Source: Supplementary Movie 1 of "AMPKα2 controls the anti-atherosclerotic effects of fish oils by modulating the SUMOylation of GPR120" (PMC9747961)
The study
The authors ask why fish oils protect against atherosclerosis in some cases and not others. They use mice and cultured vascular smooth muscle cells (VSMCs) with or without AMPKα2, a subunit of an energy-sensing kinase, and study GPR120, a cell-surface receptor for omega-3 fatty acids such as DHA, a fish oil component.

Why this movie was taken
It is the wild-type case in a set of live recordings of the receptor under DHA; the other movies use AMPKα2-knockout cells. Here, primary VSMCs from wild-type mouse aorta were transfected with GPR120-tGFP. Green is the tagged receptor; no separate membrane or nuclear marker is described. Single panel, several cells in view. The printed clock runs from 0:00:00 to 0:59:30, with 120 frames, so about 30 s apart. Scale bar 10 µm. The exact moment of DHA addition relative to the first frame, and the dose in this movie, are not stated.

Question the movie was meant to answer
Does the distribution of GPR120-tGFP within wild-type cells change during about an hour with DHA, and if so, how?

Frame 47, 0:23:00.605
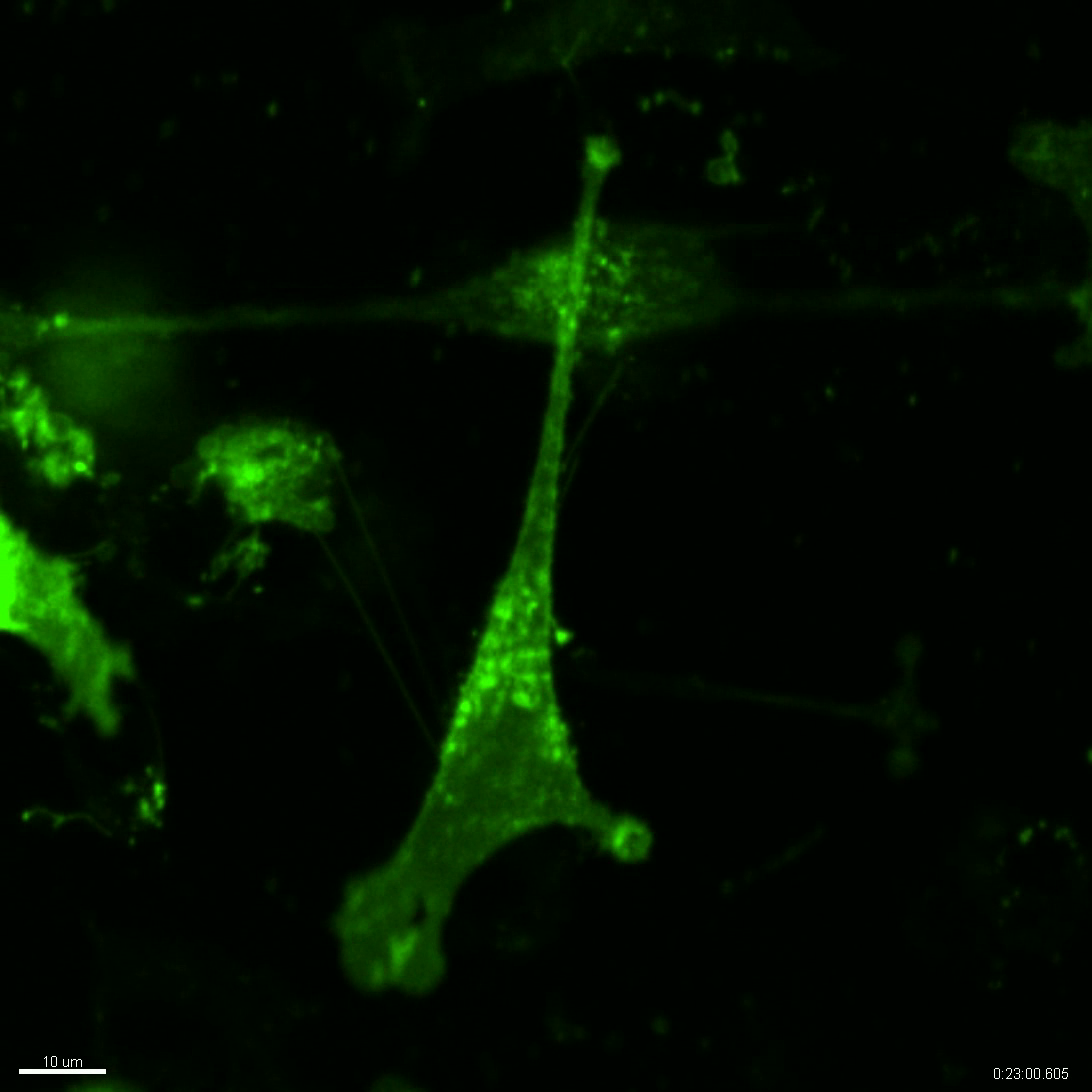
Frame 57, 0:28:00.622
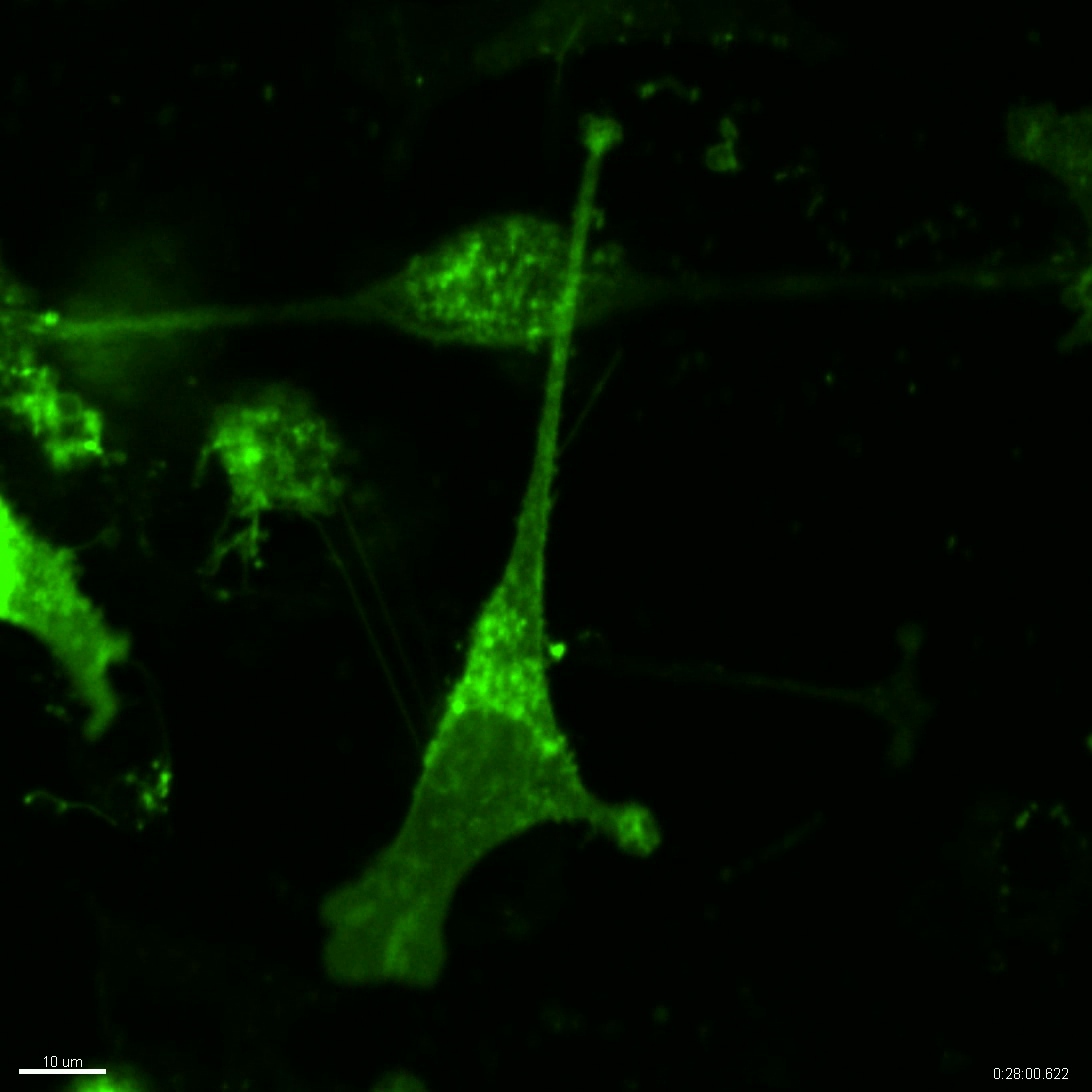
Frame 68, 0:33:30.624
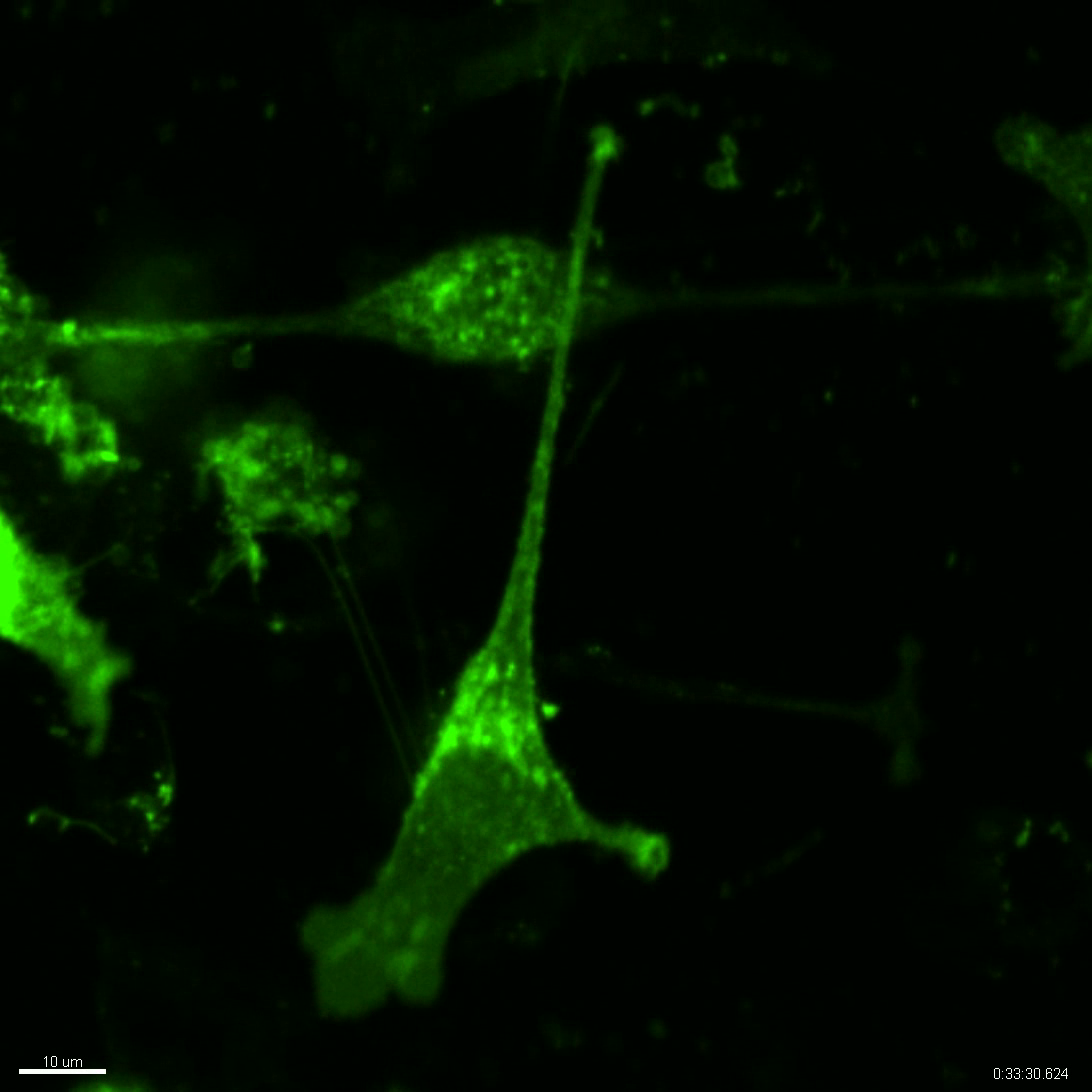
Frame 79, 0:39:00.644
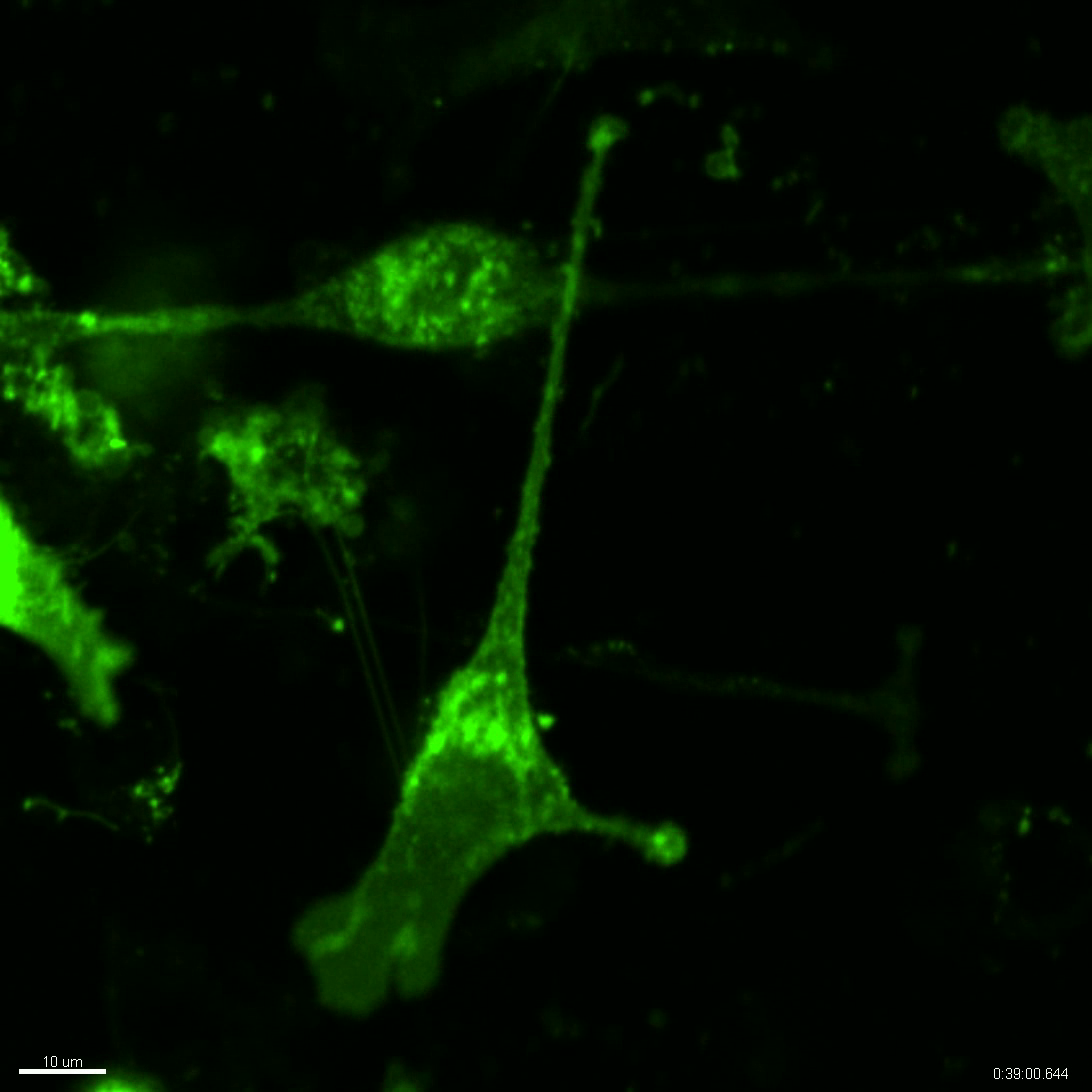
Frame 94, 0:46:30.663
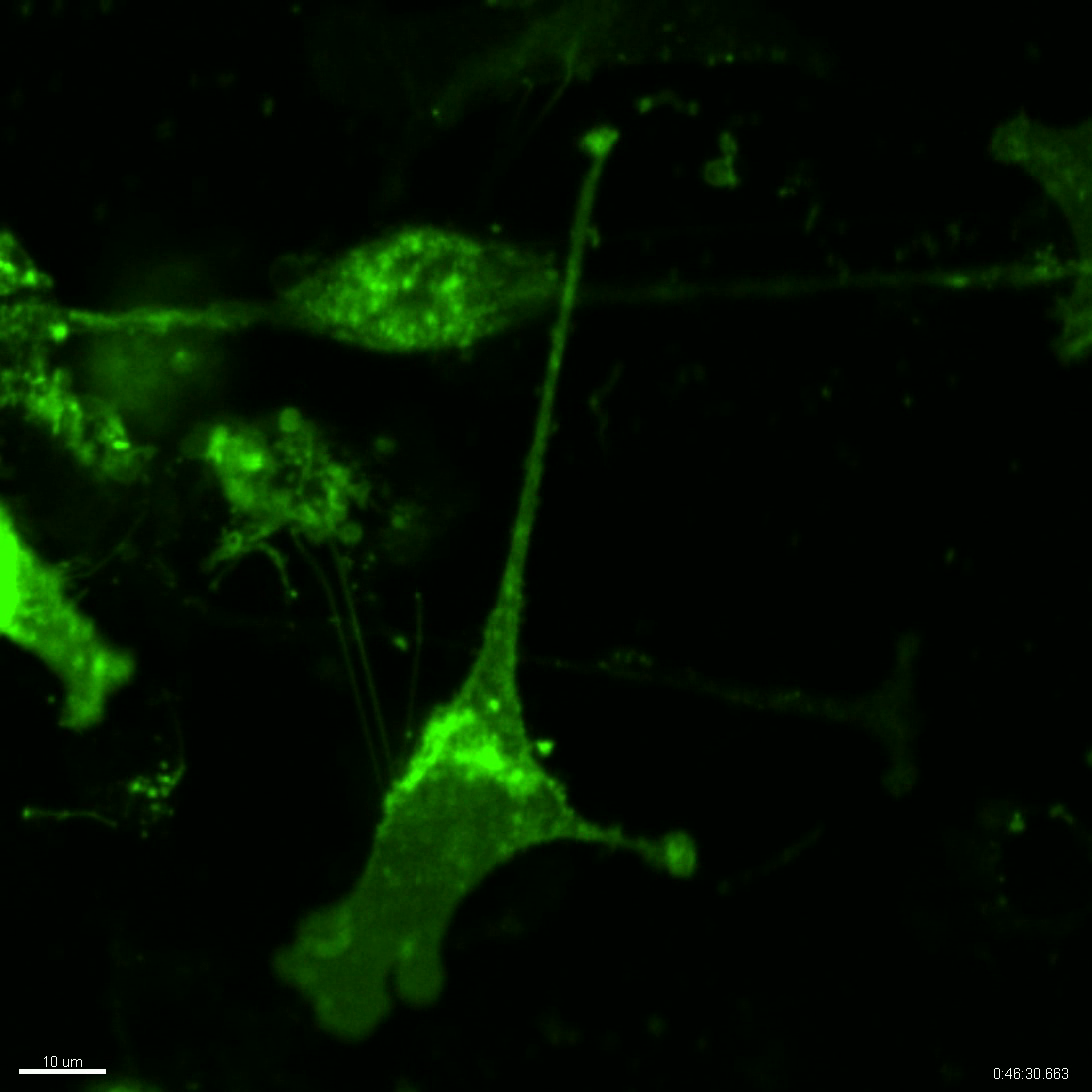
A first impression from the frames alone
A speck glides at a steady, very slow rate along one straight strand, past two other cells' structures. The frames show the speck almost still until about 22-23 min. It then moves at close to 1 µm per minute for over 30 min, crosses the retraction fibres without pausing and emerges beyond the central cell, in line with a dim neighbour's T-shaped end. Known microtubule motors carry vesicles at a large fraction of a µm per second or more. The speck's pace is instead typical of actin flow, cell crawling or slow bulk movement. Inference: it may be membrane carried on or in the neighbour's process by cortical flow, or a swelling that travels with that process, rather than ordinary vesicle cargo. Receptor-bearing membrane moving between territories this way is not explained by the background.

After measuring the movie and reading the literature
Receptor speck creeps along a neighbour's thin process
In one movie, one bright receptor-tagged speck creeps about 46 µm along a thin cell process at roughly 1 µm per minute, while many fainter dots on the same process drift the same way more slowly or stay still.

What cannot be tested comes first: with one colour and no actin, membrane or inhibitor data, this movie cannot show what drives the speck or which cell owns it. The evidence is one speck on one process in one movie.

A thin, dim process runs across the wild-type field, from a faint patch at the left, below the rounded cell, across its retraction fibres and the central cell's tail, to a T-shaped foot on the right. A receptor-bright speck travels along it. After stage drift was removed using static debris, it is parked for about six minutes, creeps at 0.5 µm/min, slows to 0.25 at 17-23 min, then runs 32 µm in 29 min at 1.11 µm/min with no backward step in 58. It slows near the retraction fibres without stopping, and reaches only the far edge of the central cell's tail on the last frame. The first reader was right about the slow directed run, wrong about the start, and too strong on constant speed and on emergence.

The addition is what the neighbours do. When granules on the process were tracked without choosing a direction, 32 of 58 moved toward the foot, 6 moved away and 20 were still; with a stricter threshold, 16, 1 and 11 of 28. Another cell's process showed no bias (5 and 4 of 34). Signal on the foot's side rose 2.4-fold and then levelled off, though focus may contribute. This agrees with slow flow toward the foot.

Several results limit that reading. Typical granules move at 0.14-0.26 µm/min in the biased sectors, several times slower than the speck. The middle sector shows no bias, lag correlation finds motion only on the far right, and the foot does not advance. A uniform conveyor is excluded. The speck may ride a faster surface flow, surf outside as a vesicle, or have its own slow motor.

The other four movies show no comparable speck; nine knockout strands are nearly still, one movie is too sparse, and those cells also move less, so genotype cannot be inferred.

The paper reports only receptor relocalisation; Supplementary Fig. S4 and Fig. 4 do not show this. The nearest known case is virus particles riding actin flow along HeLa protrusions at about 2 µm/min; bulk flow in neurites matches the granules. I score it as a modest new case of a known kind. Bleached marks on the strand and actomyosin versus microtubule inhibitors would settle it.

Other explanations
1) Extracellular vesicle or cell fragment surfing on the outside, coupled to cortical actin (about 30%). For: far brighter than the strand, short trailing tail, starts at a separate patch, speed of the order of surfing (2.2 ± 0.8 µm/min), and faster than granules, as a differently coupled cargo could be. Against: known surfing runs to the cell body, whose position here is unknown.
2) Vesicle with its own slow or intermittent motor drive (about 15%). For: outpaces the granules. Against: no reversals or fast runs at 30 s sampling, about 0.02 µm/s.
3) Filopodial tip or tether of another cell passing over the strand (about 8%). For: free-tipped fibres nearby. Against: no connecting fibre seen over 46 µm.
4) Drift, focus or free debris for the speck's path (about 2%). Against: debris-registered, straight, MSD exponent 1.93. Focus or the strand emerging from beneath the central cell may explain part of the signal rise, which should not be read as proof of flow.

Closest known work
Nearest, PMC2518865 (opened): HPV-16 particles on HeLa filopodia and retraction fibres move in directed fashion at 2.2 ± 0.8 µm/min with actin retrograde flow. Same: slow, persistent, one-way motion along a thin protrusion. Different: virus particle, toward the cell body, drug-tested.
PMC5544698 (opened): docked mitochondria and microtubules move forward in bulk in chick sensory neurites at 18 and 13 µm/h (0.2-0.3 µm/min), close to the granule speeds here. Different: neurons with advancing tips.
PMC11524947 (opened): active-fluid model and review; bulk flow 0.5 µm/min in distal axons, 3 µm/min in migrating neurons.
PMC9950420 (migrasome swellings on retraction fibres) and PMC11257967 (protrusion-based transfer): search listings only.
Left as new: only that a GPR120-tGFP speck does this on a VSMC process, outpacing its neighbours. No search hit described that.

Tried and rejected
Drift, diffusion and free debris as the cause of the speck's path: rejected. Stationary until 22 min: rejected (starts at about 6 min, slow phase at 17-23 min). Constant speed: rejected. Whole-process conveyor or rigid translation: rejected (granules slower, about a third still, T-end fixed, no bias in the middle sector). My earlier granule speeds and 3-fold signal rise: replaced by unbiased counts and a 2.4-fold rise. Receptor transfer between cells, DHA dependence and AMPKα2 dependence: not testable.

